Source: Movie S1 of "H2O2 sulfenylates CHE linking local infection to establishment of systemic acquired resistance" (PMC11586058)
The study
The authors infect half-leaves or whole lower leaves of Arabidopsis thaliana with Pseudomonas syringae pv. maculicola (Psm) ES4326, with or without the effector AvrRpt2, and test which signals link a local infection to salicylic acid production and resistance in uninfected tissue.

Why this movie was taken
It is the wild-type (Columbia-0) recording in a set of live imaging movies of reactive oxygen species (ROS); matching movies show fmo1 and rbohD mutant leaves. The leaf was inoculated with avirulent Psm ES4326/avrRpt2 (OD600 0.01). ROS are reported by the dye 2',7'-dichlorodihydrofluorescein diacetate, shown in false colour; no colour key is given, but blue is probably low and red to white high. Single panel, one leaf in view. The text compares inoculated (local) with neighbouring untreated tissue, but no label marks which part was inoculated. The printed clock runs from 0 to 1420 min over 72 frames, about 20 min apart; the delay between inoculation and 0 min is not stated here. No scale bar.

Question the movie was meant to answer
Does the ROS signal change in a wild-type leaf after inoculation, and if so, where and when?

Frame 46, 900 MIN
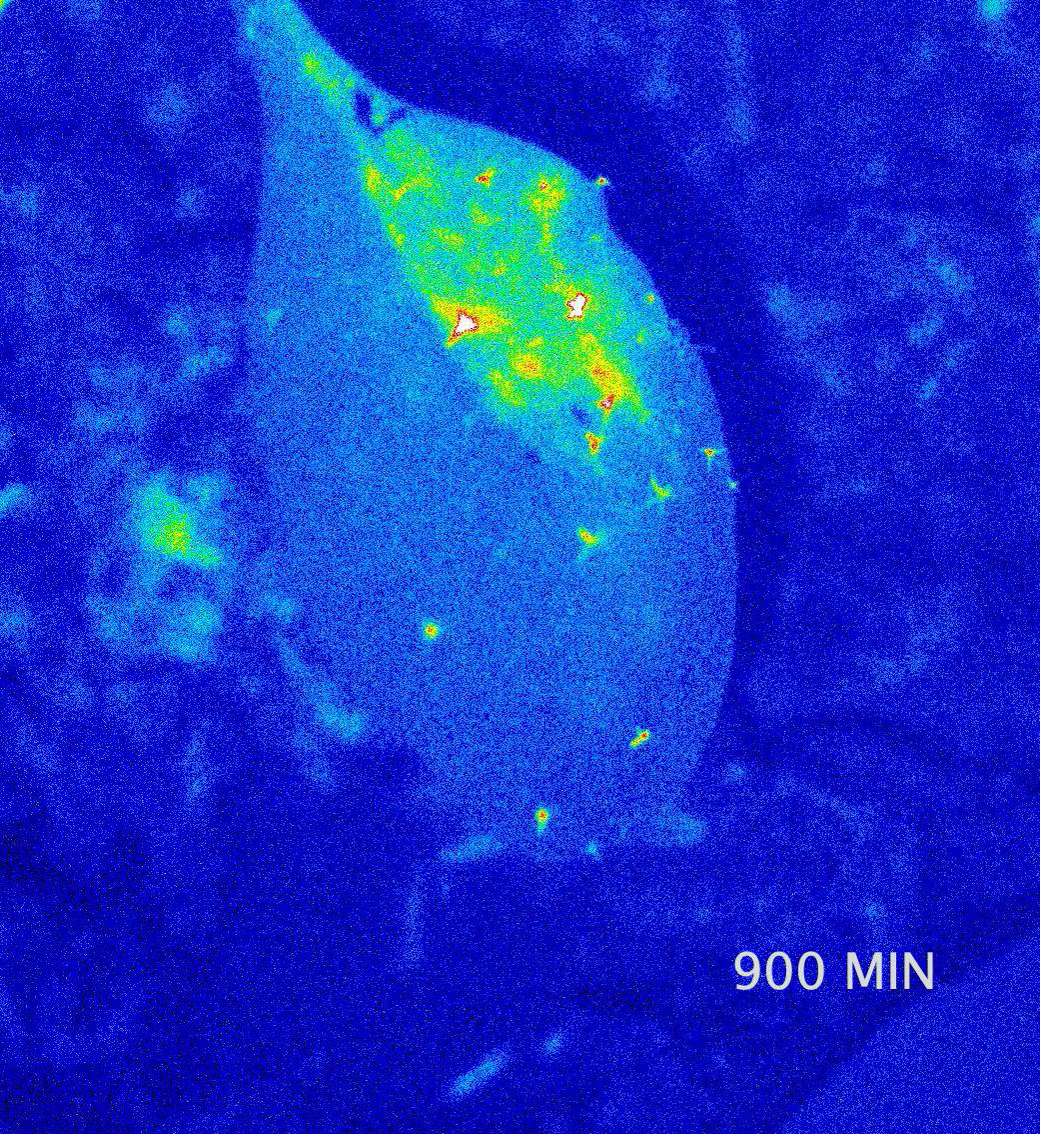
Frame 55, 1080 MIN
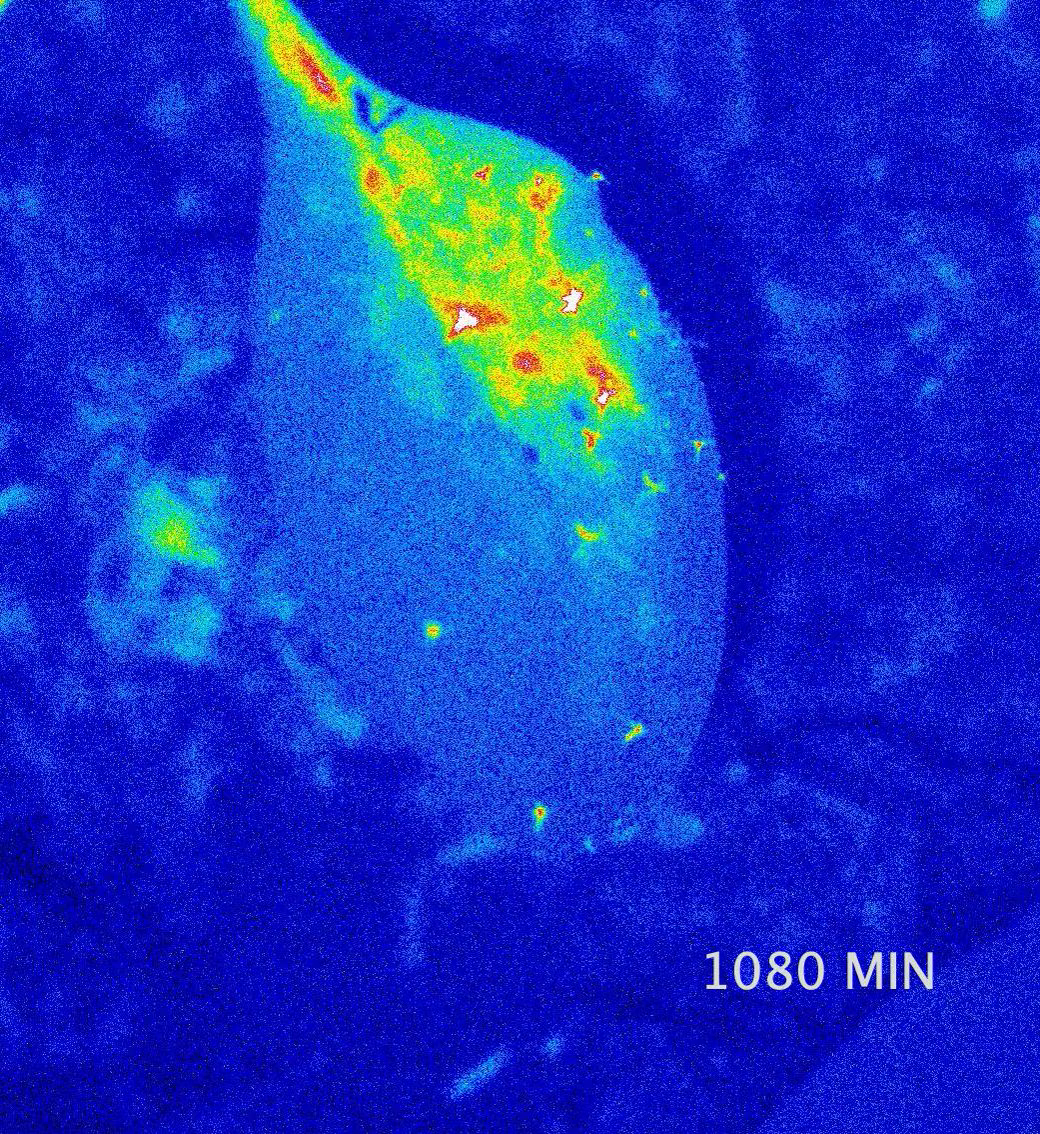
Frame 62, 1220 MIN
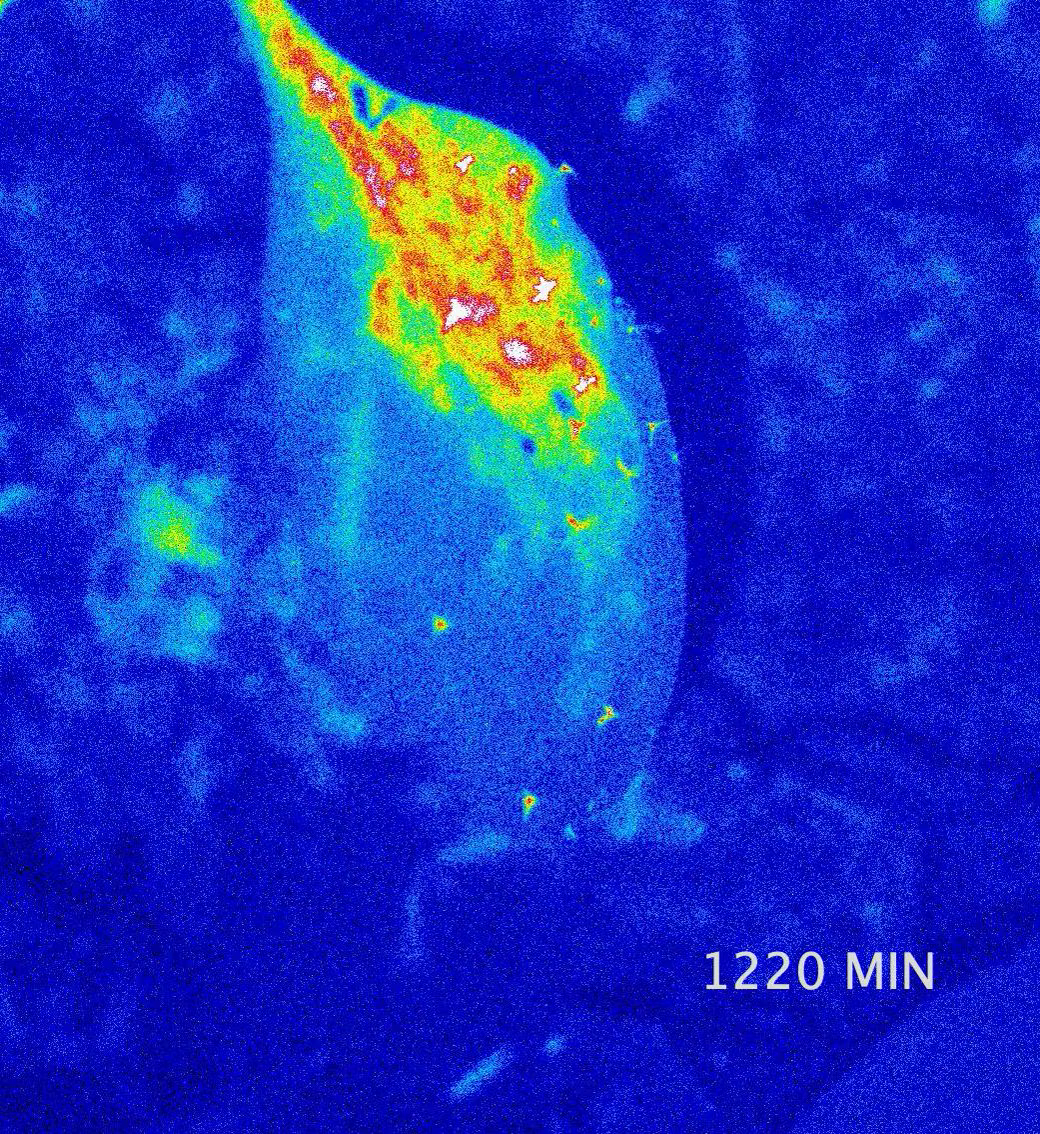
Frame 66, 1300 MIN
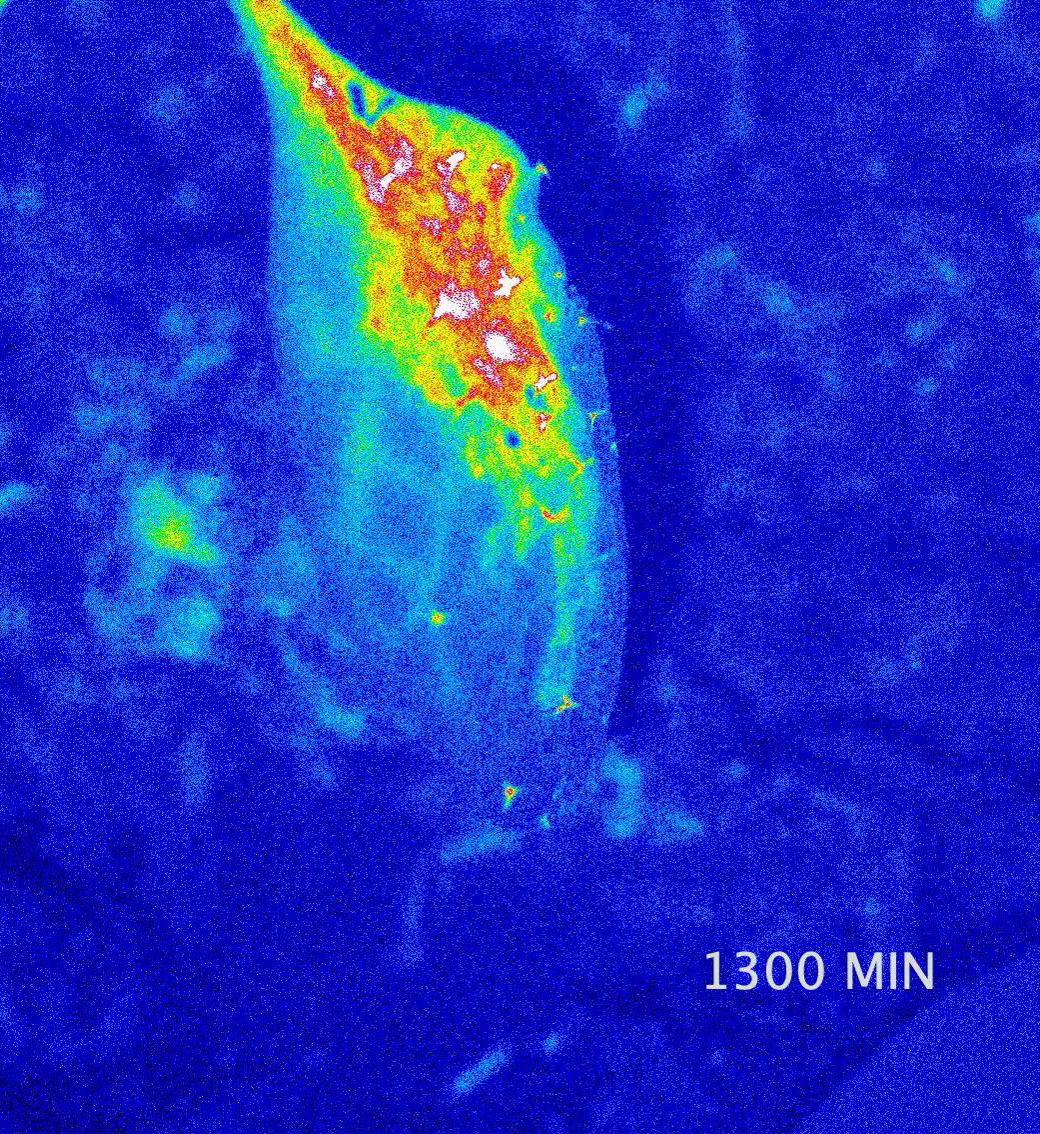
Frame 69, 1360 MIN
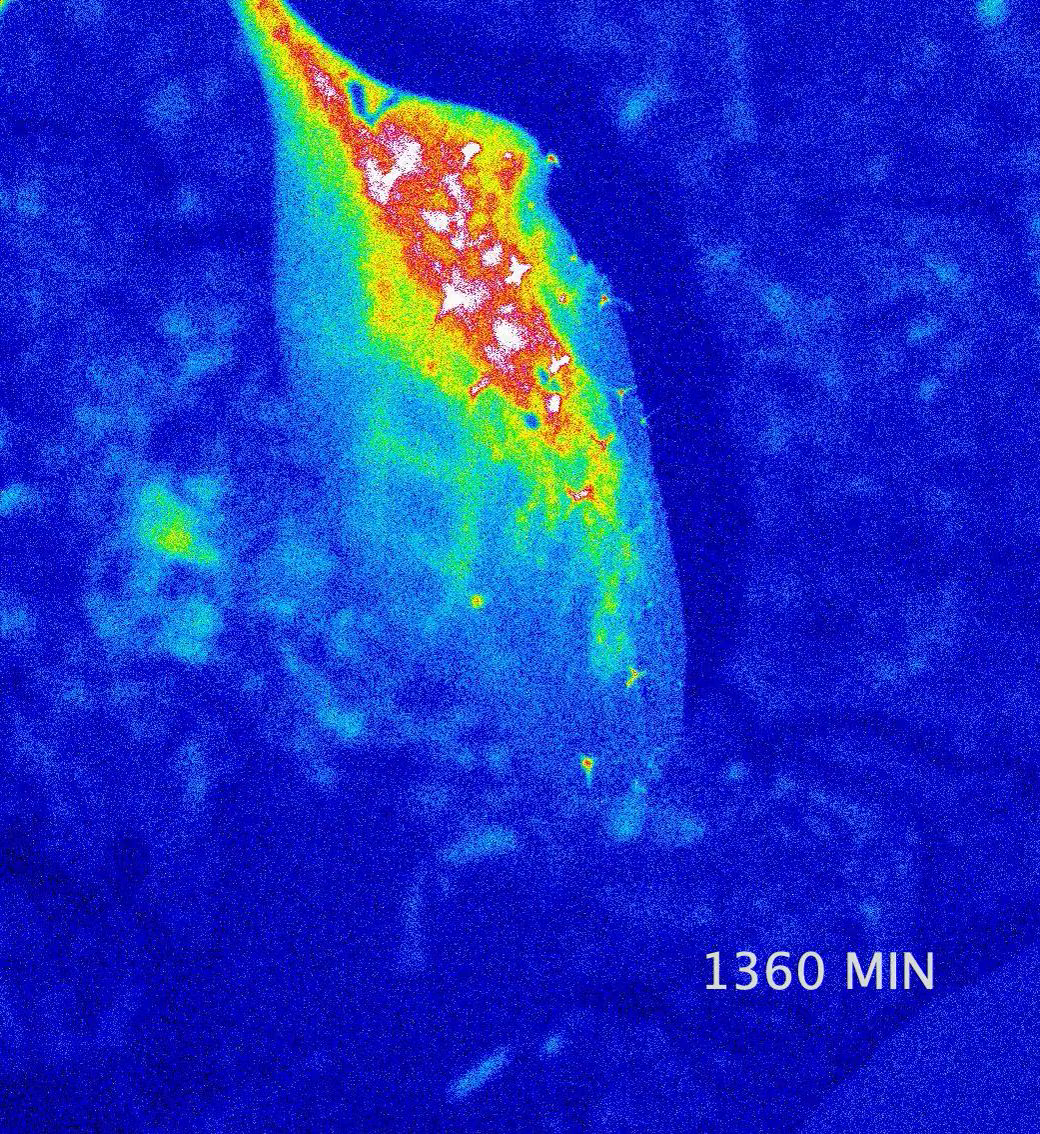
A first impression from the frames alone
Axis signal appears in the petiole hours before the distal axis and tip, against the expected xylem flow. Seen: petiole signal is clear by frame 45 (880 min) and strong by frame 55 (1080 min). The strand along the blade axis beyond the midrib-side large trichome becomes clear only around frames 66-69, and the tip stays low. Known: the transpiration stream runs from petiole to tip, while phloem of an exporting leaf runs toward the petiole. Inference: if the two large-scale signals share one source in the basal half, the order fits phloem-directed export or a basally biased ROS relay better than xylem carriage of dye or bacteria. The notes offered vascular dye transport without using direction to separate these options. The petiole is closer to the hot zone than the tip, so distance could explain part of the delay.

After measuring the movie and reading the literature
Leaf stalk glows before the leaf tip
In one infected leaf the stalk lit up hours before the outer midrib, even at equal distance from the bright zone, but it seems to start as its own small spot, other leaves do not clearly repeat it, and nothing shows which transport route (if any) is responsible.

What is missing comes first. No mock, undyed or tracer-loaded leaf exists, and no phloem block was made, so direction of vascular transport is untested. The order below is seen in one wild-type leaf (1 of 1 movie).

The inoculated half can be inferred from a dark mark at its base, matching the right-half treatment in Fig. 4D. The hot zone is bounded by the midrib and nearly reaches the petiole.

The reported order is real. After registration, petiole bins pass a 30-unit rise at 920-940 min; the axis beyond the zone does so at 1200-1280 min. The soil background is constant, so display scaling is not the cause. At equal distance from the zone's two edges the sides match within 60 px, but at 80-180 px the petiole leads by 2.1-5.4 h. Simple distance does not explain that.

The phloem inference does not follow. The petiole did not visibly receive a continuous front from the blade: a compact spot appeared beside the mark at 780-840 min, near the time the basal zone accelerated, while the neck between lagged. The premise of one shared source is therefore doubtful. Whether the spot is stray inoculum, dye, wounding or a true vascular response is unknown.

Speed does not decide it. A line from the spot gives about 0.6-1.1 px/min and the distal edge 0.3-0.5 px/min, which looks slow for sap flow. But coarse petiole bins rise almost together, and threshold times depend on brightness, so I do not use speed to exclude phloem. Distal timing is also non-monotonic.

Repeats are poor. In fmo1 (Movie S2) the zone grows about 104 px towards the petiole and 120 px away from it between frames 45 and 72 (140-unit level, wide strip). The far petiole gains 7 units and the next bin 13, against 2-3 in the outer blade: a slight excess in favour, far weaker than in wild type. In rbohD the petiole gains 6-7 units late while outer tissue changes little, but the leaf moves and its source is weak. The Fig. 4D wild-type leaf shows the opposite bias, with a dim petiole and signal far up the midrib; the fmo1 leaf there has a bright petiole strand. In Movie S3 blades precede petioles; in S4 petiole and midrib light early.

Petiole signal itself is thus already on show in the source paper. What remains new is only the order in this one leaf, most likely a separate basal focus of unknown cause.

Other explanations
1. Phloem-directed export: about 15%; not tested (no tracer, chilling or girdling). For: petiole lead at matched distance from 80 px; near-synchronous petiole rise in coarse bins; H2O2 in petiole exudates (Fig. 4C); bright GRXS13:LUC petioles. Against: neck lags the spot; dim petiole in the Fig. 4D wild-type leaf; near-symmetric growth in Movie S2. Slow apparent spread is only weak evidence against it.
2. Basally biased cell-to-cell RBOHD relay or stronger vascular response: about 20%. For: no petiole rise in rbohD before 1080 min. Against: its source is weak, its leaf moves, colour range differs, and a small late petiole rise does occur (26 to 32, 29 to 36 units), so it cannot separate source from relay.
3. Xylem carriage: about 5%. Petiole is upstream in normal flow, but infiltration pressure could have pushed fluid basally, so order alone does not exclude it.
4. Pure distance, registration or brightness effect, including unstained HR autofluorescence: about 5%. Distance is disfavoured from 80 px outward; autofluorescence cannot be tested.

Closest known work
Nearest opened: PMC11586058, the source. Same: dye, pathogen, petiole signal in fmo1 Fig. 4D and Movies S3/S4, H2O2 in petiole exudate. New here: only the measured petiole-before-distal-axis order in the single Movie S1 leaf. PMC8237631 (opened): reports that systemic ROS signalling in Arabidopsis depends on RBOHD/F in phloem and xylem cells; differs in being excess light, minutes, own data in rice. PMC7610290: attempted, not in the open collection, not read. PMC3701462 (DIR1 in petiole exudates): listing only, not opened. No search hit described this order; title/abstract search of open papers only.

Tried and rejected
Display rescaling (background constant). Distance alone (lead persists at 80-180 px). One outward front from the blade (neck lag); the spot-to-blade fits were poor and one 130-unit fit broke numerically. My earlier argument that slow spread excludes bulk flow is withdrawn: coarse bins rise nearly together and there is no scale bar. Frames 70-72 (tracking lost). A check was an import error. Movie S7 profile runs beside the source and the leaf shifts after about 1080 min. S3/S4 box intensities partly hit captions or missed the organ, so only pictures were used. S2 axis drawn by eye.

